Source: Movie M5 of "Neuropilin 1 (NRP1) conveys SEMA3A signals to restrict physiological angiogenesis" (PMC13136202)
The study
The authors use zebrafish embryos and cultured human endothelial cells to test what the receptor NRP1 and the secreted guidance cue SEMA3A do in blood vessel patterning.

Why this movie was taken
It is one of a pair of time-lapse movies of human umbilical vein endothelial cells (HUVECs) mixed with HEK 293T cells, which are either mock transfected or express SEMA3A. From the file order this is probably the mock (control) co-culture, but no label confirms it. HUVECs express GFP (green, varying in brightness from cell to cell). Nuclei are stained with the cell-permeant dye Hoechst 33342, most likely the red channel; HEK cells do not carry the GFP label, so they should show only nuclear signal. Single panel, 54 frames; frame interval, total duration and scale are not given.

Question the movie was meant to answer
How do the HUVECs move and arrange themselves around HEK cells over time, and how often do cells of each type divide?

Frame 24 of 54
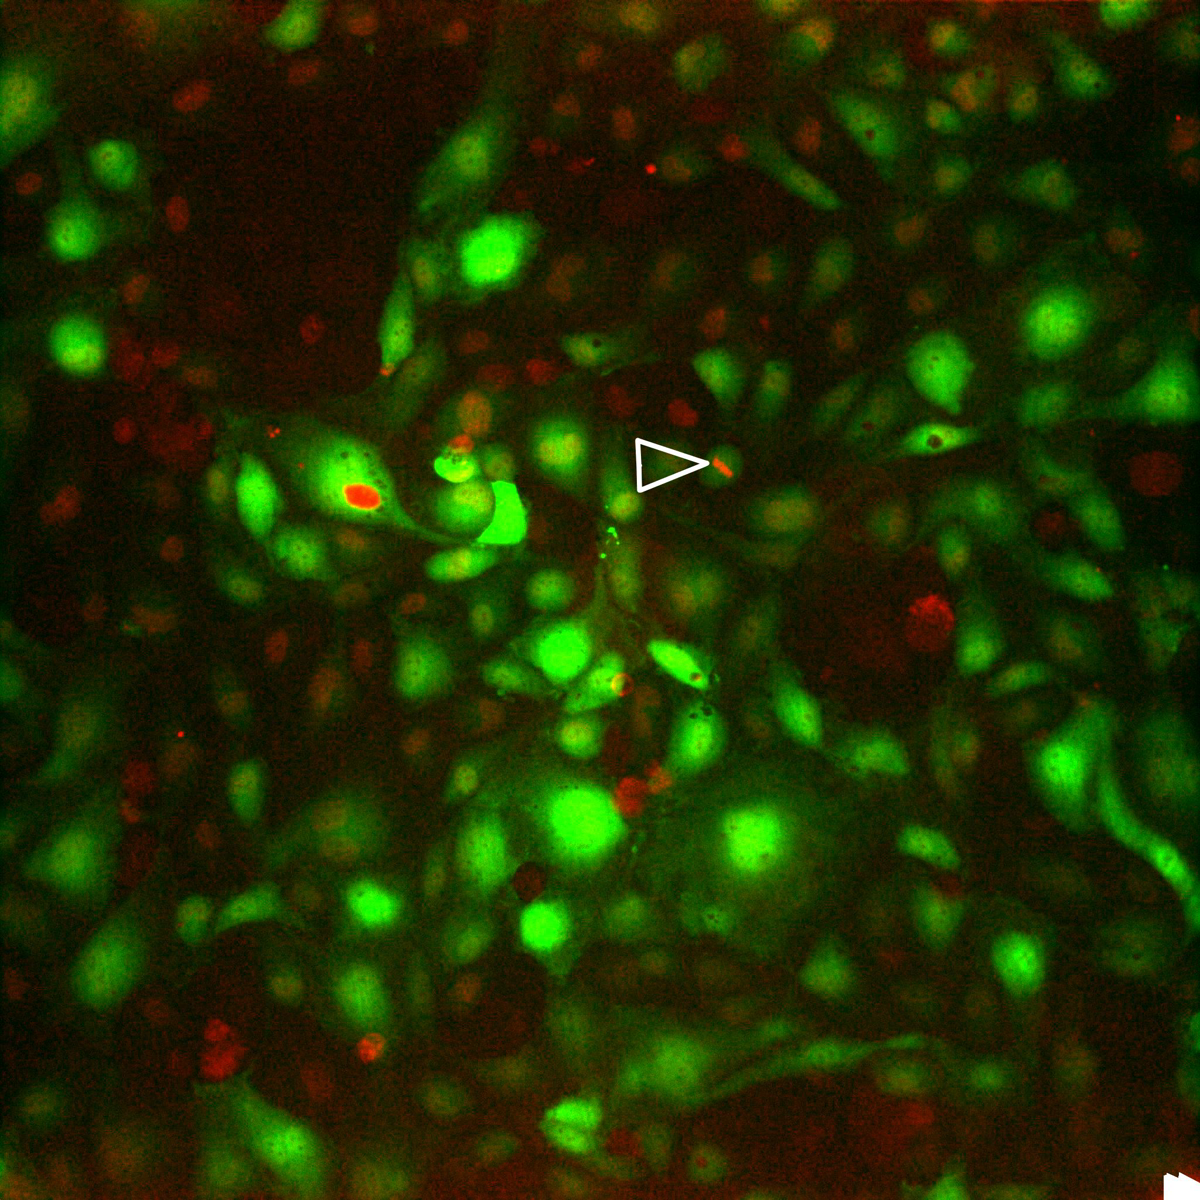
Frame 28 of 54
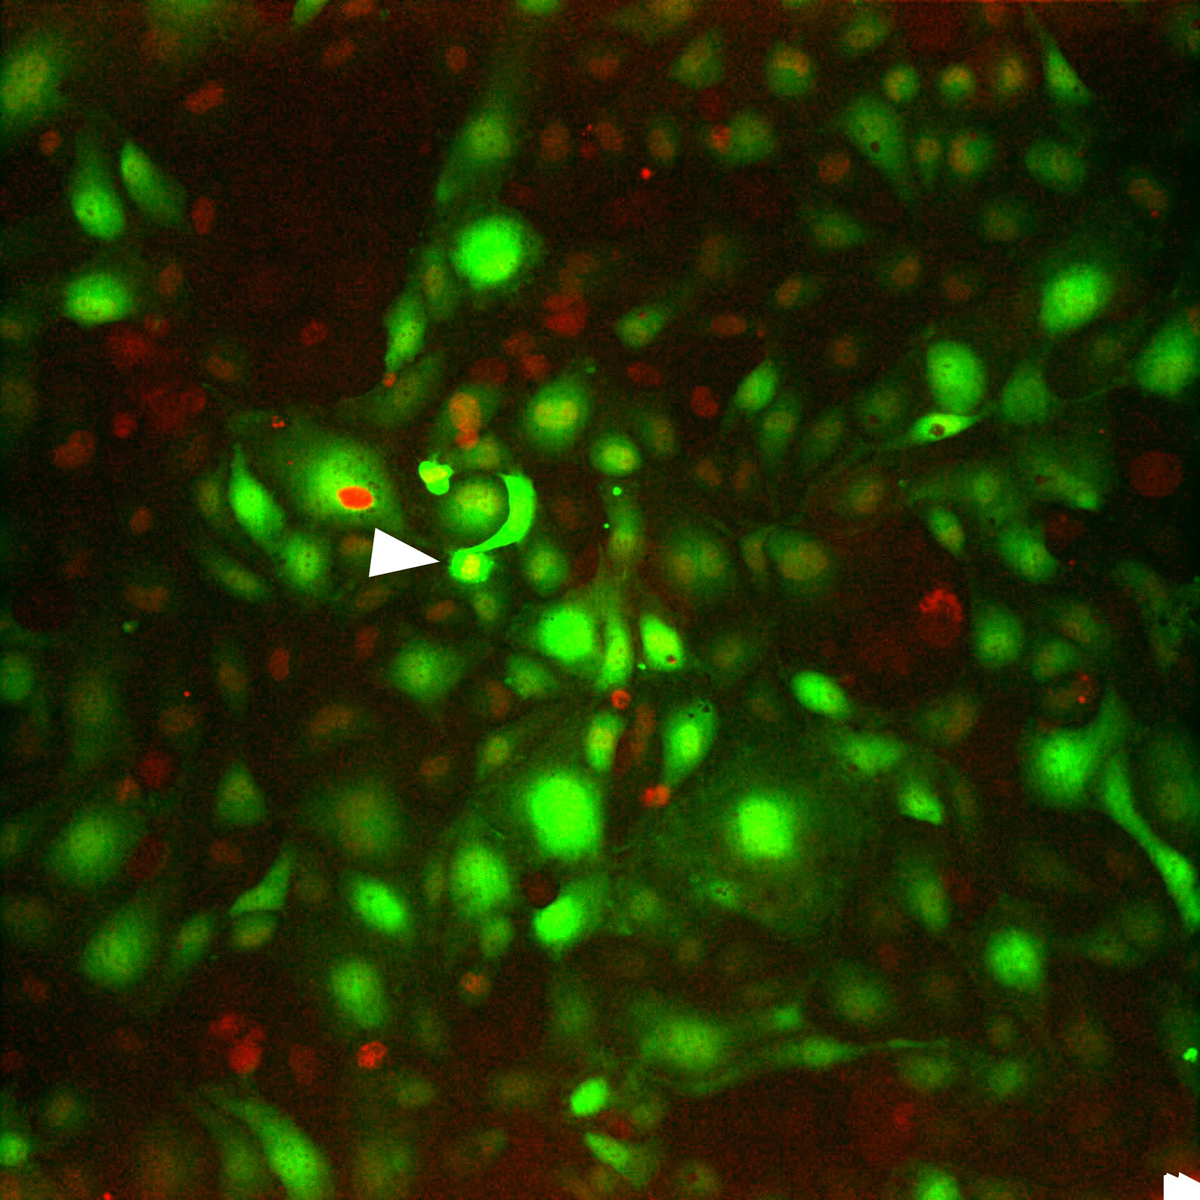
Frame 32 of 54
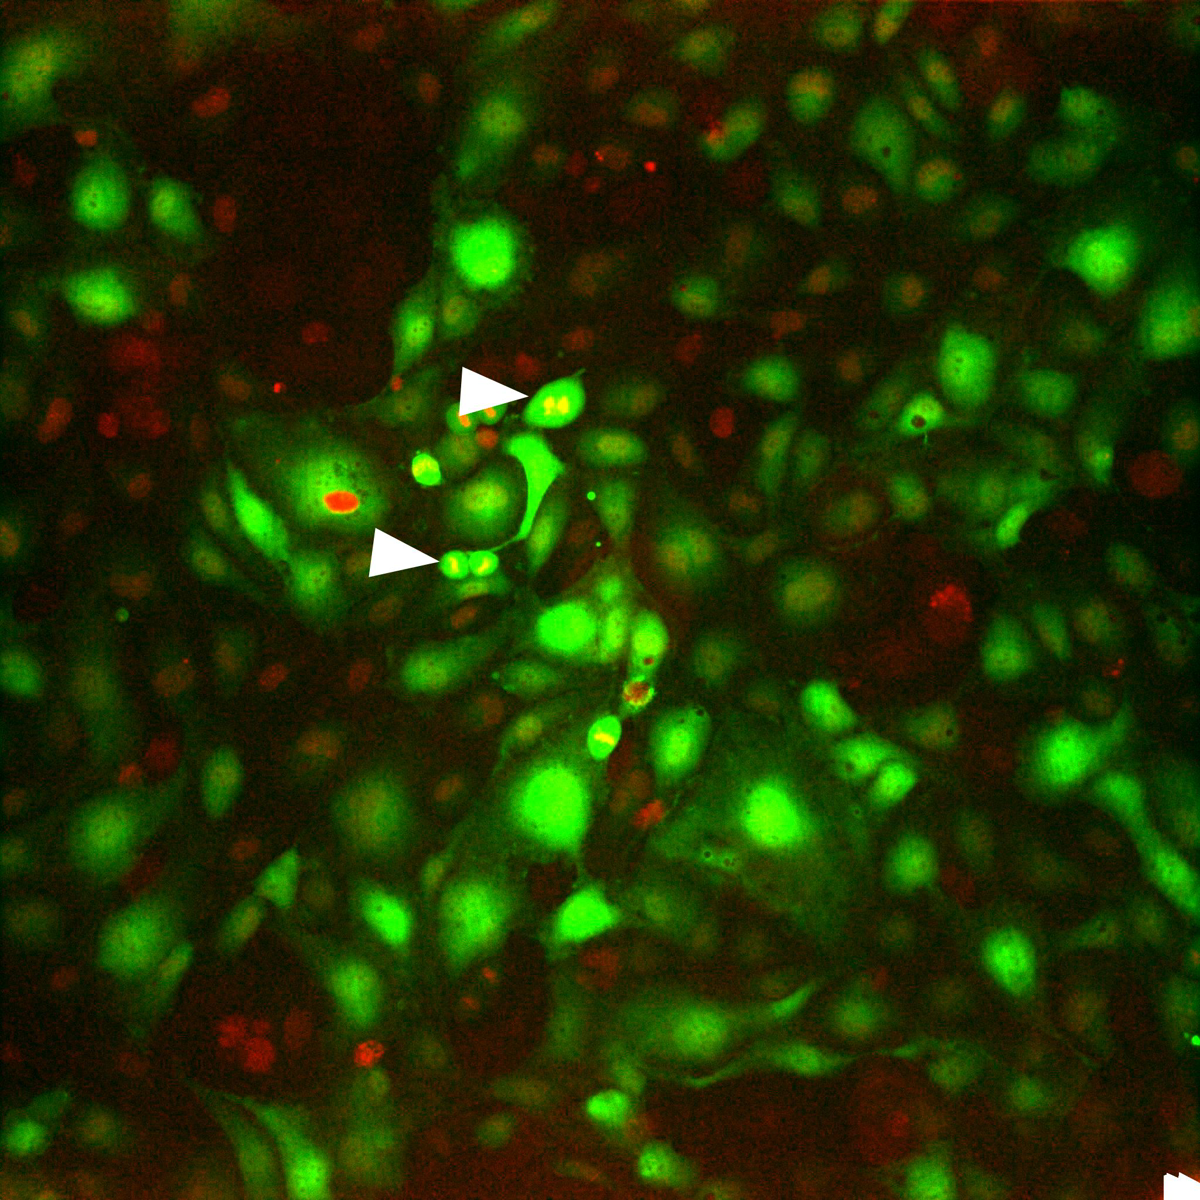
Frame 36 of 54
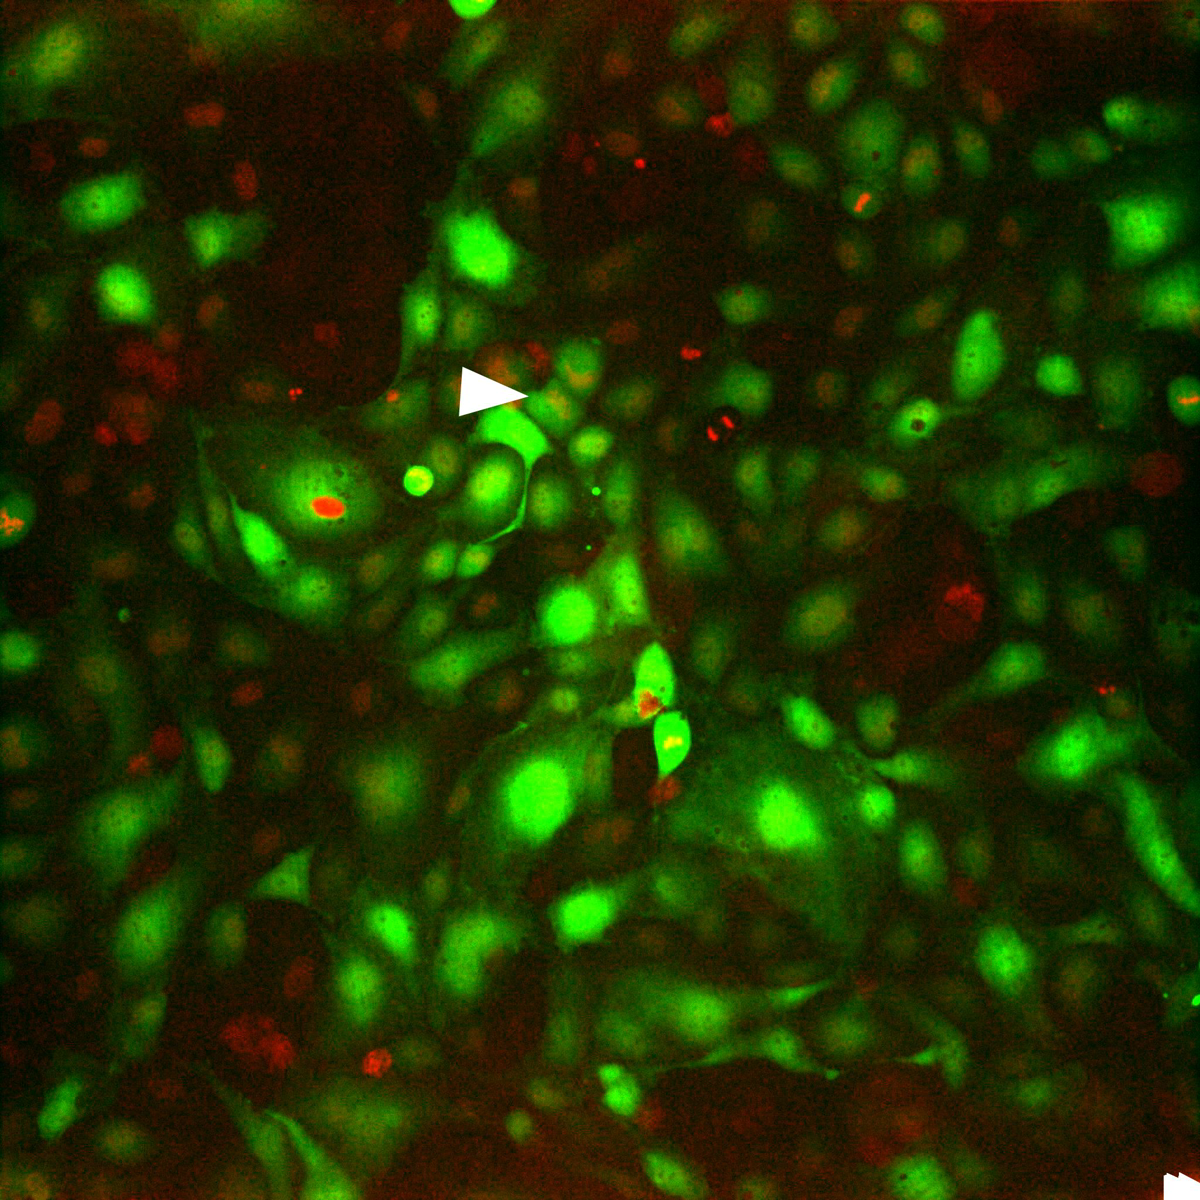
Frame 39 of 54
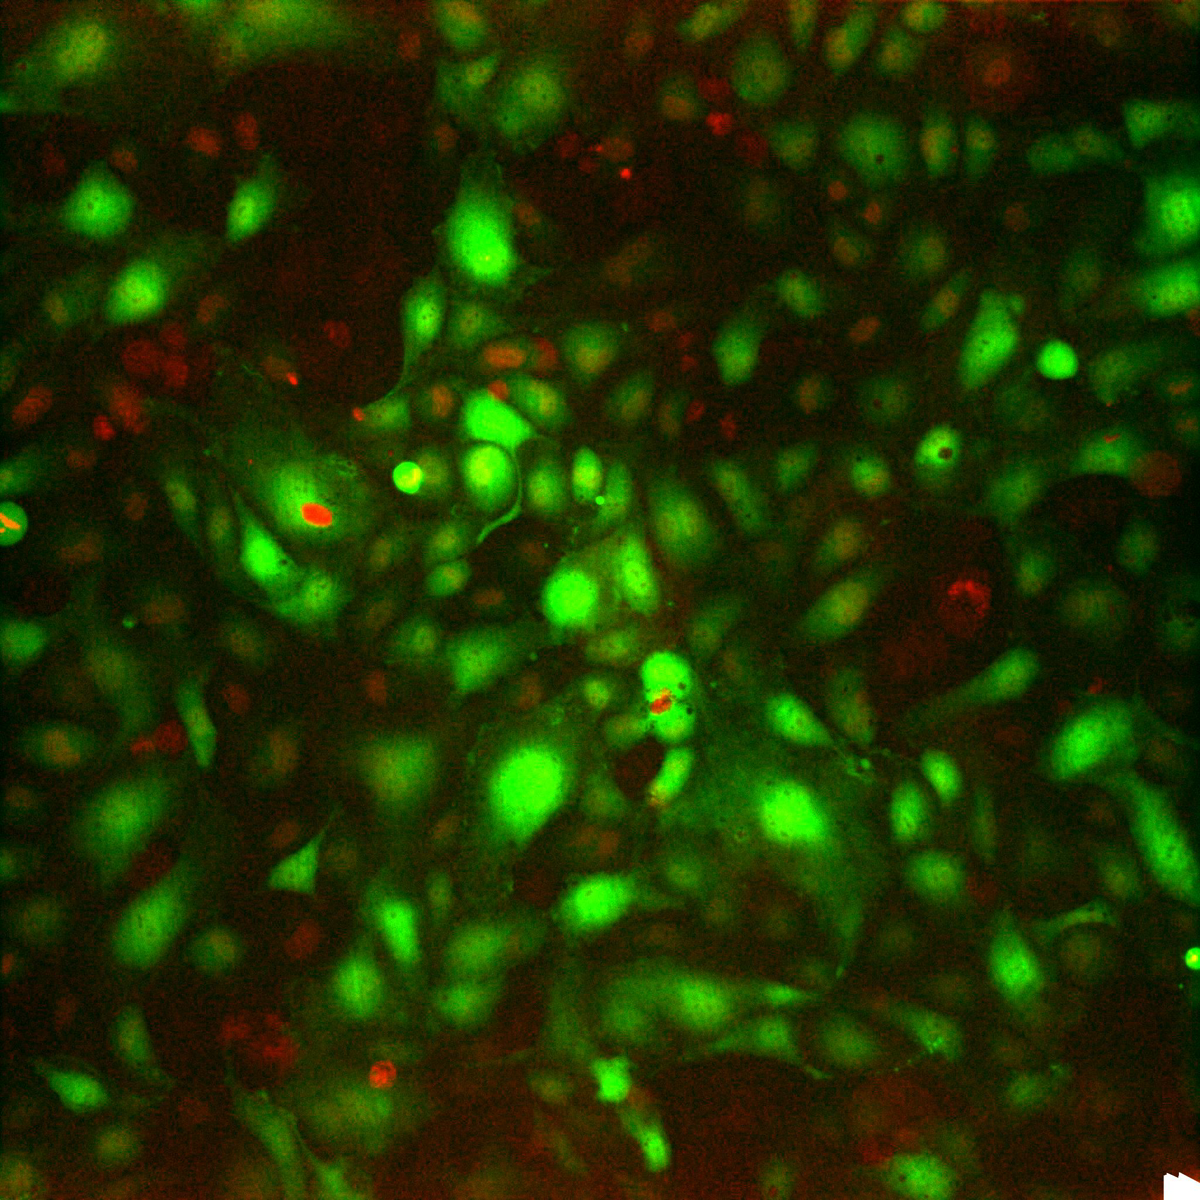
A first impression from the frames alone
A HUVEC beside a dying body rounds for many frames, blebs violently, then respreads with large vacuoles, some containing Hoechst signal. Seen: the small GFP-bright cell touches the fragmenting Hoechst-rich body around frames 16-25. It stays compact or round to about frame 39, with a central Hoechst signal that sometimes looks bar-like. It blebs at frames 40-44, then spreads again from about 46. After respreading, a cell at this place has large GFP-free holes (frames 47-52), and at least one holds Hoechst signal at 51-52. Established: blebbing can accompany apoptosis, mitotic exit or strong cortical contraction, and cells can recover from early apoptosis. Inference: the cell may have swallowed the neighbouring dying body, or slipped out of a stalled mitosis, or recovered from early death. The notes record blebbing and recovery but do not link them to the earlier dying neighbour or the later vacuoles. Identity across the crowded frames is likely but not certain.

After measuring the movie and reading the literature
Vessel-lining cell balls up, bubbles, then recovers
One blood-vessel lining cell that had been in contact with a dying neighbour shrank into a ball for about five hours, bubbled at its surface for about an hour, then flattened out again without visibly dividing, with a small DNA-positive spot in one of its cavities; six other cells holding similar spots did not do this.

What cannot be tested comes first. There is no death, phagosome or spindle marker, no z-stack, and GFP saturates during the key hours, so why this cell rounded is unknown.

What is seen is one HUVEC in the control co-culture. From about frame 12 its lacy, hole-filled edge wraps a Hoechst-rich dying body, with tiny Hoechst dots in the lace at 19-22. Most of the body is not swallowed: it drifts away after frame 24. The cell shrinks, is irregular until about frame 30, is a smooth sphere at 31-39, blebs at 40-41 and 43-44, and has spread again by 50-52. Overlap tracking joins these stages into one cell. At 15 minutes a frame the compact phase lasts about five hours.

Afterwards there are two GFP-free holes. One is Hoechst-positive over frames 50-54; the other shows no excess, and only 39 of 335 hole detections in the movie have a comparable excess. That supports an inclusion; its origin in this dying body is inferred. A large hole already existed before contact, so the vacuoles are not simply the meal.

Was it mitosis? The nucleus curved around a hole before full rounding, as described in HUVECs and other cells holding corpses, and no sharp plate, fragmentation or division was seen. But brightness and width overlap five prometaphase controls, and integrated Hoechst was uninformative. A stalled mitosis therefore keeps a 25% chance; a non-mitotic contraction, including possible sublethal apoptosis, has 65%.

Did handling the corpse cause it? The count speaks against a general effect. Across this movie and its SEMA3A partner, seven cells held Hoechst-positive material in holes, and only this one, 1 of 7, balled up for hours and respread. No second case was found by a round-cell search. True deaths in these movies end in fragmentation and loss of GFP.

The paper counts divisions in this movie; Fig. S5c shows the cell unmarked and the text searches found no mention. The nearest published sequence is neurons that round, bleb and die on touching corpses, 21 of 26; recovery after blebbing is known from anastasis work. What remains new is one endothelial cell that went through a similar sequence and survived: a well-tracked single case of known behaviours, with the causal link untested.

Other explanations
1. Prolonged mitosis without a plate, then slippage: 25% (raised). For: about 5 h rounding, chromatin values within the prometaphase range, blebs, one cell afterwards; a HUVEC at the left edge also holds a plate for about 10 frames. Against: crescent nucleus and irregular outline before rounding; no multilobed nucleus seen, though late nuclear signal is weak. Integrated Hoechst cannot decide.

2. Sublethal apoptosis (anastasis): 20%, inside the best reading. For: shrinkage, brighter nucleus, blebbing, recovery. Against: no fragmentation; no death marker; real deaths here fragment and lose GFP.

3. Wrong cell joined up, or another cause: 10%. Against a wrong cell: continuous overlap track.

Separate question, the Hoechst spot lying above or below the cell: 20%. Against: it sits in a GFP hole and moves with the cell for five frames.

Display or codec artefact: under 3%. The neighbouring hole shows no excess and most M5 holes do not. Against this: the saturated wedge reads red 69 on background 30 at frames 16-18, but 34 on 29 at frame 28.

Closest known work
PMC3312890 (opened, passages read), nearest for the sequence: neurons touching a free corpse round up, bleb and die; 21 of 26 died, while astrocytes engulf corpses and were never seen to die from contact. Same: corpse contact, then rounding and blebbing. Differs: neurons, death within hours; here a HUVEC recovers.

PMC6695441 (opened, passages read): 5.1% of HUVECs contain dead cells, host nucleus pressed to a crescent. Differs: end-state counts, no rounding and recovery in the passages read.

PMC6170572 (opened, passages read): anastasis review; recovery after shrinkage, nuclear condensation and blebbing. Differs: stimulus applied and removed, death markers used.

PMC9816111 (opened, passages read): cell-in-cell structures lengthen mitosis (76 versus 55 min) in Pals1-mutant brain progenitors. Relevant to the mitotic rival; differs in cell type and far shorter delay.

PMC12877012 (abstract only): photoreceptor cells recover from rounding and blebbing.

Left as new: one endothelial cell going through contact, collapse, blebbing and recovery in one track.

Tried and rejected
Uptake as a sufficient cause of rounding: came out against, 6 of 7 hosts did not ball up. Chromatin width and brightness as proof of no mitosis: not decisive, values overlap prometaphase; my first comparison used too few controls, and a later metaphase peaks at only 178. Integrated Hoechst as DNA content: rejected, since pre-mitotic controls rise (37k to 55k, 31k to 47k) and a neighbouring nucleus fades late. 'Vacuoles are the swallowed body': rejected for one hole present at 9-11. First segmentation and first hole positions were wrong and were replaced (then 21, 27). The round-cell detector found this cell (frames 31-45) and no comparable one; it misses round phases with irregular outlines, and not every track was viewed. Host counting was done on about 10 sampled frames per track, and one M6 host (frames 3-22) is hard to read.

